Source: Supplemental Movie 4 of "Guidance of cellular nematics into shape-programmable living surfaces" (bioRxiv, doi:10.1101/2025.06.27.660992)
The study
The authors grow sheets of NIH-3T3 mouse fibroblasts, elongated cells that align with their neighbours over long distances (nematic order). Places where the alignment is locally lost are called topological defects. They measure the forces in these sheets and ask what the sheets do when their attachment to the substrate is removed.

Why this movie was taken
It shows an unconfined (not micropatterned) monolayer. The cells were treated with blebbistatin, which lowers cell contractility, and with collagenase, which digests the extracellular matrix holding the cells to the substrate. Imaging is phase contrast in a single panel, with no fluorescent marker or colour code; defects are not marked in the frames shown. The printed clock runs from 0 to 29 min over 30 frames, about 1 min apart; whether 0 min is the moment of collagenase addition is not stated. Scale bar 250 µm.

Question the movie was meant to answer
How does the cell layer behave over time as its adhesion to the substrate is removed, and does any movement relate to the local cell alignment?

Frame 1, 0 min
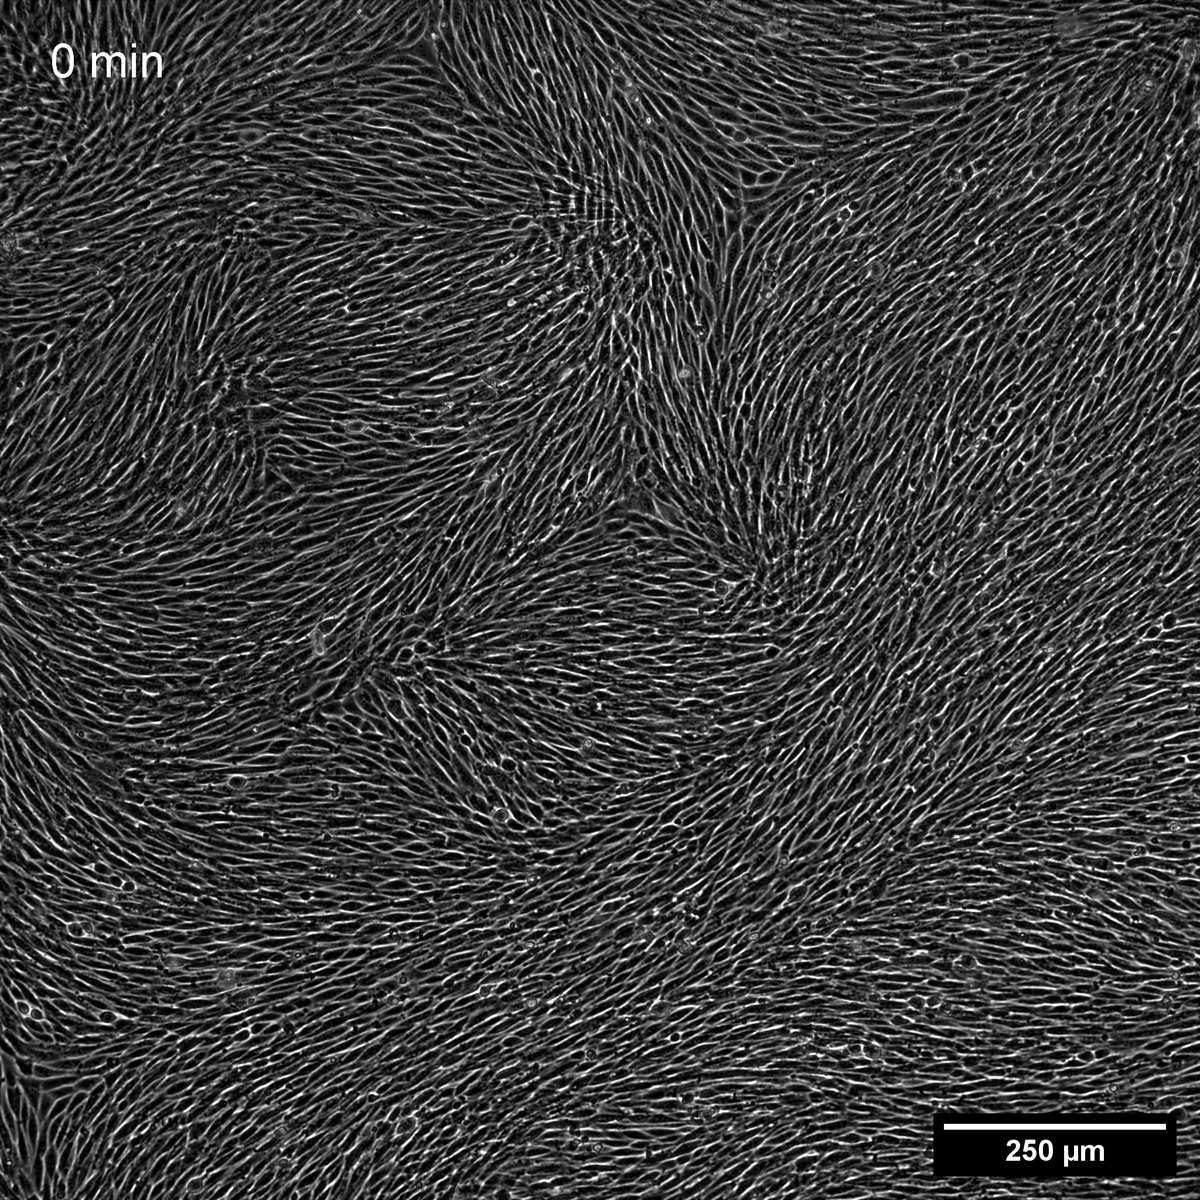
The NIH-3T3 fibroblasts form a confluent, still-attached sheet in which each spindle-shaped cell lies parallel to its neighbours, so alignment persists over hundreds of micrometres and bends gradually between domains. In such cells, integrins couple actomyosin bundles to the extracellular matrix, and myosin II pulls mainly along the cell's long axis. Aligned cells should therefore make the layer's tension directional, with much of it normally borne by the substrate.

Alignment fails where domains meet. At threefold junctions, such as the one in the upper part of the close-up, cells arriving from three directions leave broader, polygonal cells between them, as expected for a −1/2 defect. Elsewhere cells bend around a comet-like head, resembling a +1/2 defect; near the close-up's lower left, crossing outlines suggest that cells crowd or overlap there, though phase contrast cannot prove layering.

Collagenase should cut the matrix anchorage, leaving cell–cell contacts to carry whatever stress remains, while blebbistatin lowers that stress by inhibiting myosin II. The test is whether the freed sheet stays put, retracts or tears, and whether defects set where. For now the sheet shows no holes or retracting edges and few rounded cells, so adhesion still appears to hold; a single frame cannot reveal its tension.

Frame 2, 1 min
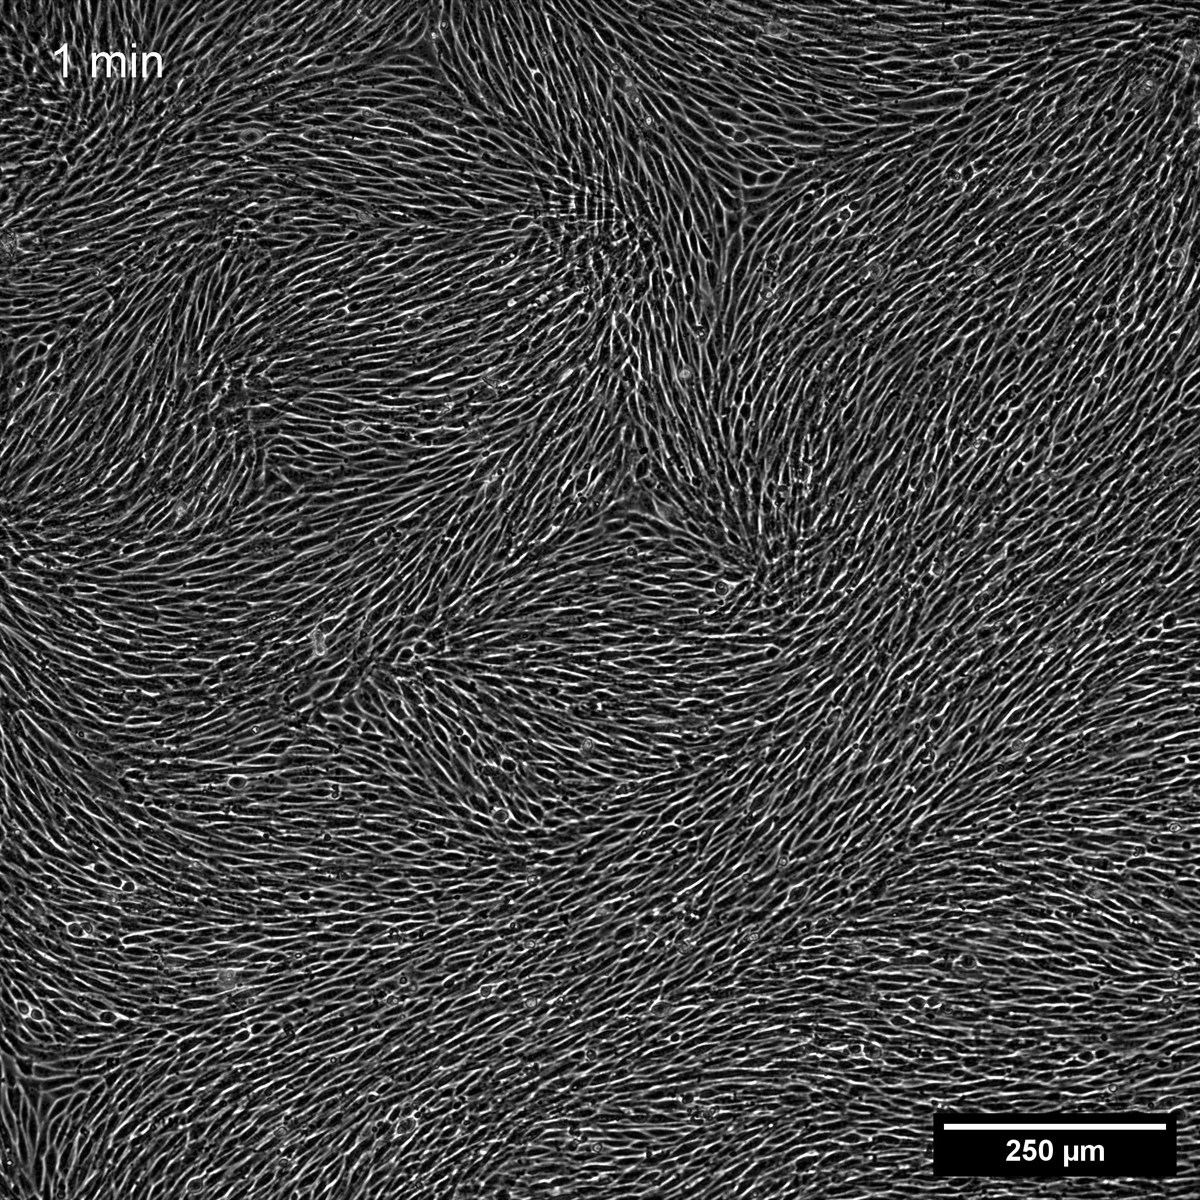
The fibroblast sheet holds its place over this minute. Individual spindle cells, the few rounded cells and the broad polygonal cells at the threefold junctions keep the same neighbours and positions, and no gap opens either within aligned domains or at the defects. Enough matrix anchorage, cell–cell adhesion or both therefore remains to balance whatever tension the layer carries.

This stillness does not show that collagenase is inactive. The enzyme has to reach and cut collagen beneath a confluent layer, and integrins bound to other matrix proteins, such as fibronectin, may go on holding the cells, so anchorage could be weakening before anything moves. With myosin II inhibited, low residual tension would also give a partly freed sheet little reason to recoil. These frames cannot separate the two explanations, but they provide a stable baseline for judging whether later movement begins at defects.

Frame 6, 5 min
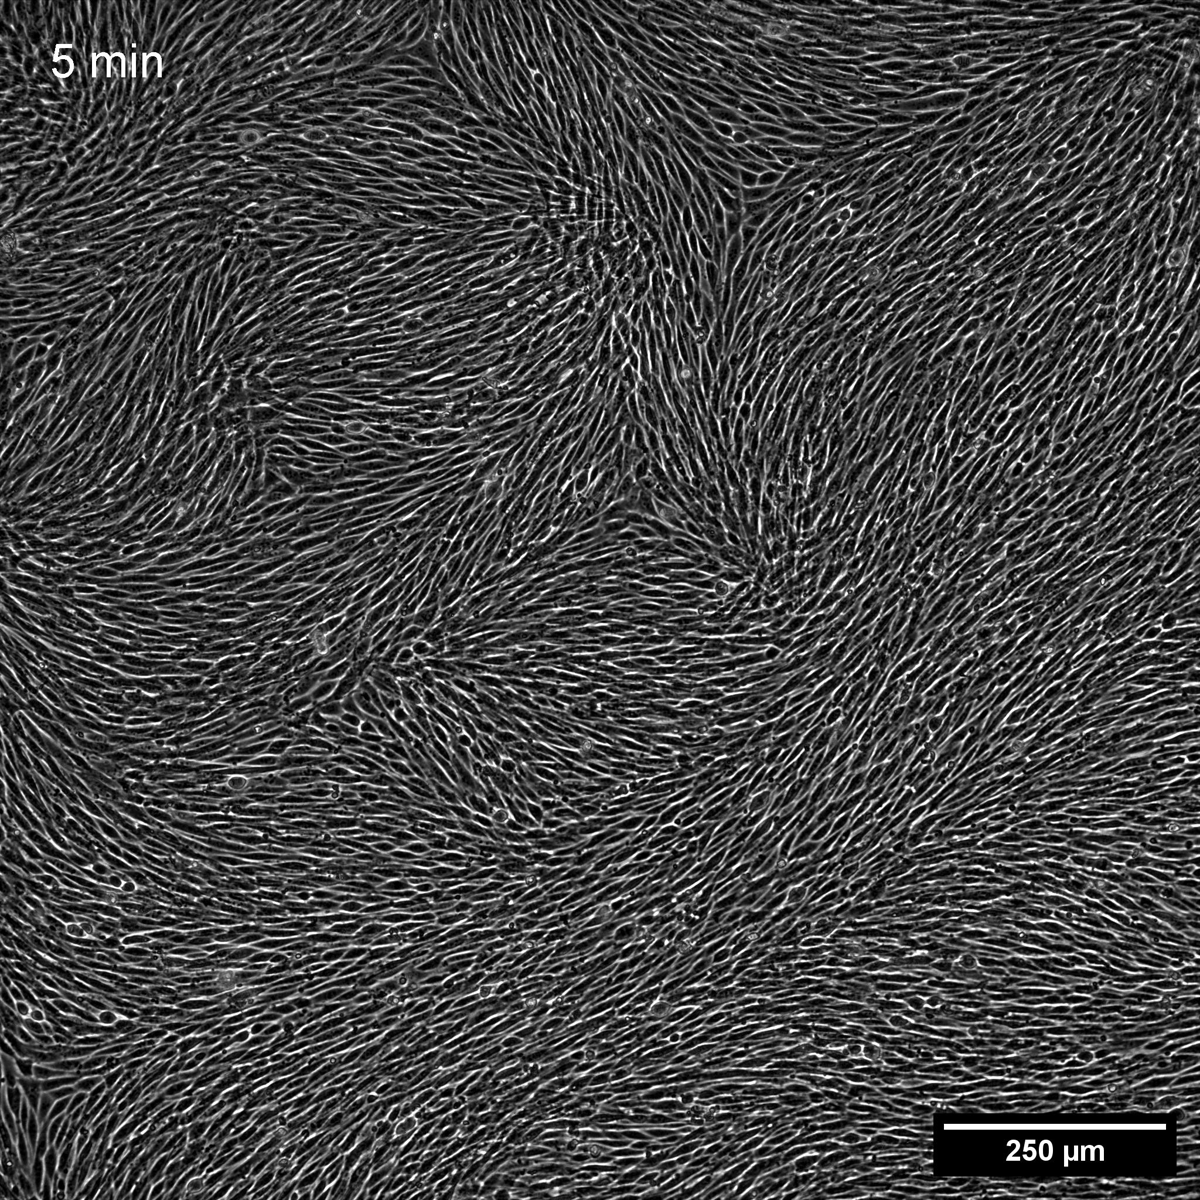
The fibroblast sheet still holds in place through 5 min. Cells at the threefold junction, in the crowded comet-like head and in the aligned domain between them keep their neighbours and outlines, with no gap, directed drift or new rounding beyond frame-to-frame flicker.

Ordinary crawling would be hard to see here, since 3T3 cells in dense layers typically move only a micrometre or so in four minutes. A tensed layer losing its anchorage, however, would be expected to shift by whole cell widths, so no large-scale release has happened yet. Collagenase is probably still thinning the matrix links, and the remaining attachments can share the load until too few are left; if so, detachment could come abruptly after a quiet lag. Low tension under blebbistatin remains an equally good explanation. The defects show no early weakness so far, but without visible release their role has not yet been tested.

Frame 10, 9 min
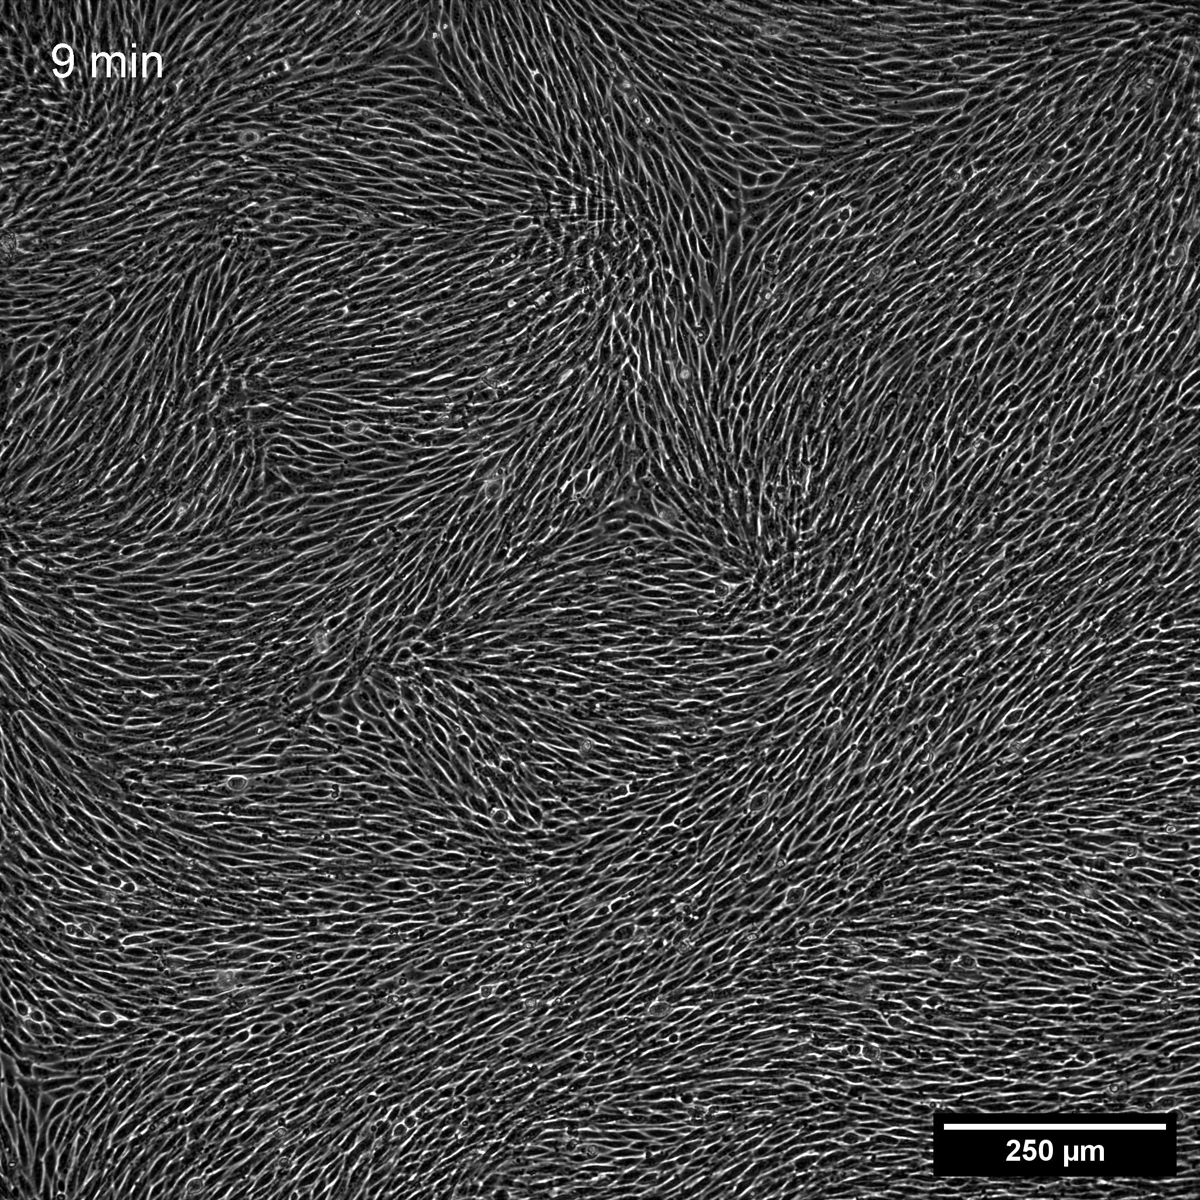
The fibroblast sheet remains anchored and continuous through 9 min, but a first, very small motion tied to alignment may be starting. Two +1/2 heads, the upper one and the central crowded one, shift about 1 µm, each head-first and away from its own tail, while the threefold junctions and most of the aligned domain stay within a few tenths of a micrometre. So small a shift could still be ordinary cell movement. Neighbours and orientation are kept and no gap appears. Cell outlines in the aligned domain look slightly softer, which could reflect a small change in cell height, but a focus change would look the same.

Head-first motion is opposite to what a freed contractile layer should do. It is what an anchored layer would do if its tension were falling, because cells that relax lengthen along their axes and let the head move outward. Blebbistatin is probably the cause. The quiet also argues against a rapid, widespread loss of anchorage in a strongly tensed layer; gradual matrix digestion remains possible, with neighbours sharing load if single attachments fail.

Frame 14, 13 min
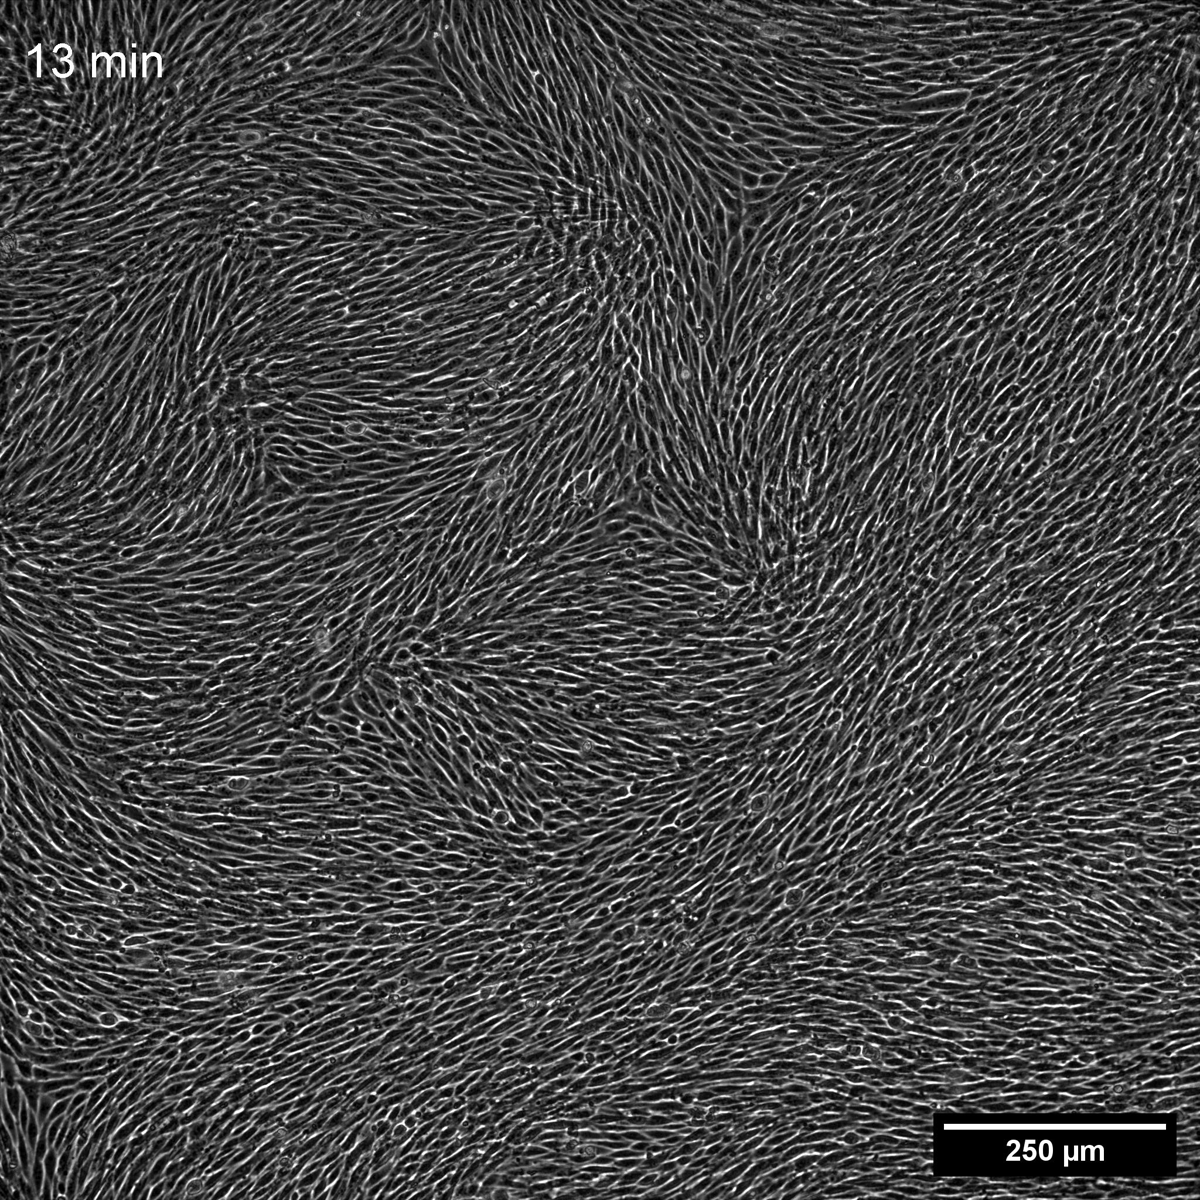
The fibroblast sheet stays anchored through 13 min while it slowly relaxes in a pattern set by alignment. The upper and central +1/2 heads creep a further 2 µm or so, each head-first in its own direction, which a stage drift could not produce; the threefold junctions and the large aligned domain move less than about 0.6 µm. Across the sheet the tissue lengthens by about 0.3% along the local cell axis and narrows by about as much across it. Neighbours are kept and no gap opens.

Lengthening along the axis is the reverse of contraction, so the cells are probably losing myosin-driven tension under blebbistatin while their matrix bonds hold. The authors' blebbistatin-only movie shows the same head-first motion on a larger scale, which they attribute to recoil of the soft substrate as the pull on it falls. Cell edges and several rounded cells lose some contrast; slight thickening or lifting could do this, but so could focus drift. Collagenase may be cutting bonds, yet nothing here shows release.

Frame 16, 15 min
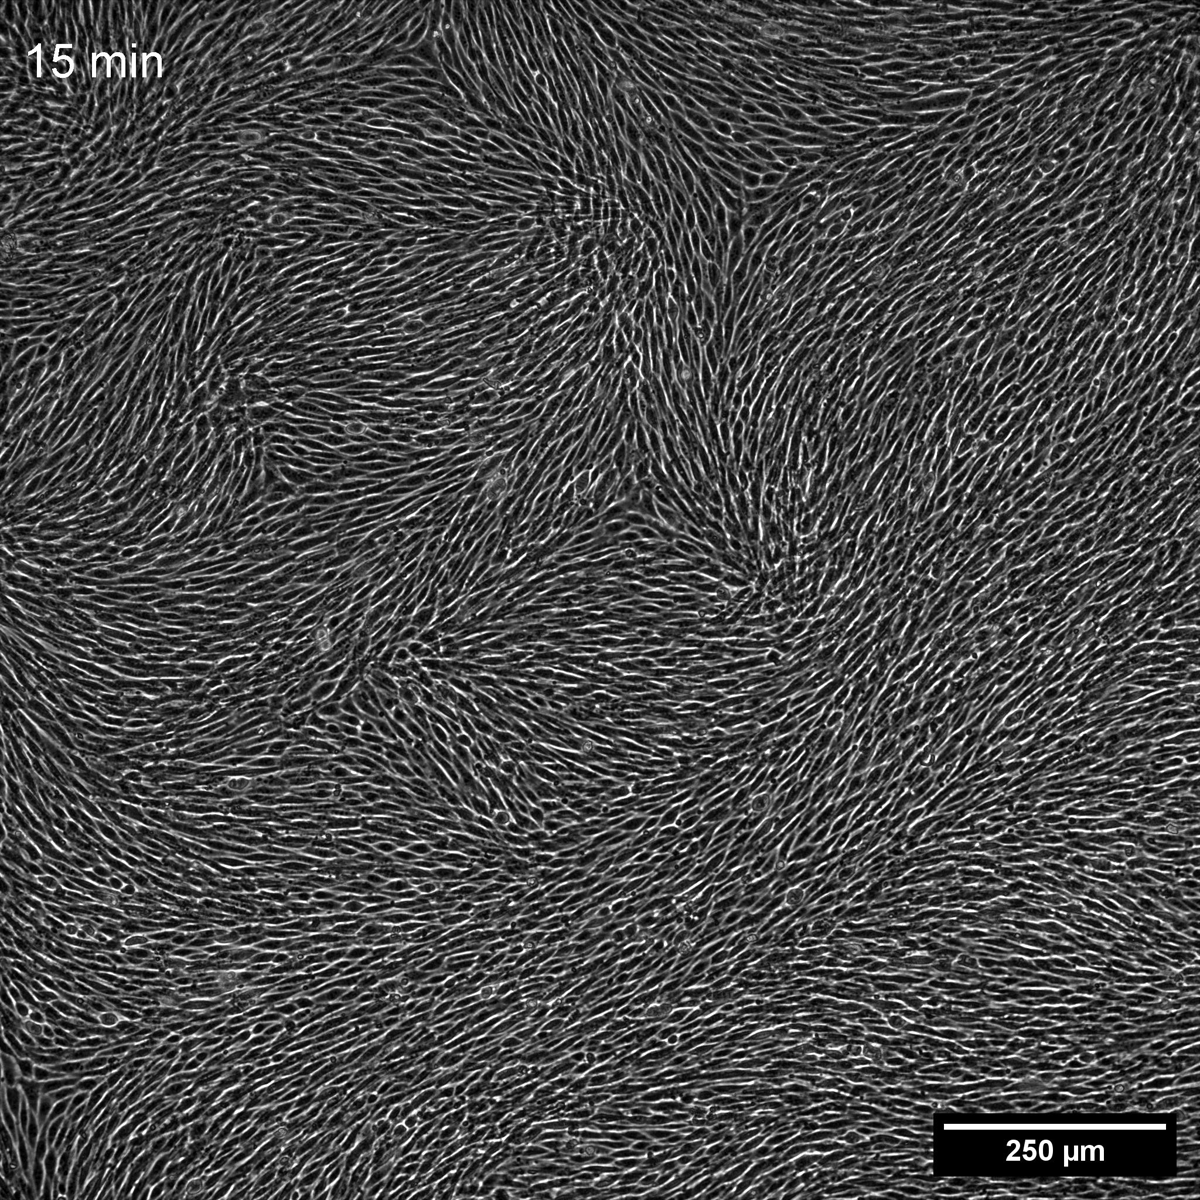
The fibroblast sheet is still anchored at 15 min, and its slow relaxation continues. The +1/2 heads add another 1 to 2 µm of head-first creep, so the upper and central heads have now moved about 5 µm since the start and the cores of the threefold junctions 2 µm or less. Over the same 15 min the tissue has lengthened by roughly 0.6% along the local cell axis and narrowed by roughly 0.8% across it. Rounded cells and spindle cells keep their neighbours, and no gap opens. The small further loss of contrast remains within what a focus drift could produce.

This motion does relate to alignment, but in the sense of falling tension, not of release. Bending alignment around a +1/2 head concentrates the pull toward the tail, so when blebbistatin weakens that pull the head should spring outward. In the authors' untreated sheet no such lengthening appears within 50 min, which supports the drug as the cause. Enough matrix bonds, perhaps undigested collagen or fibronectin, still hold the layer.

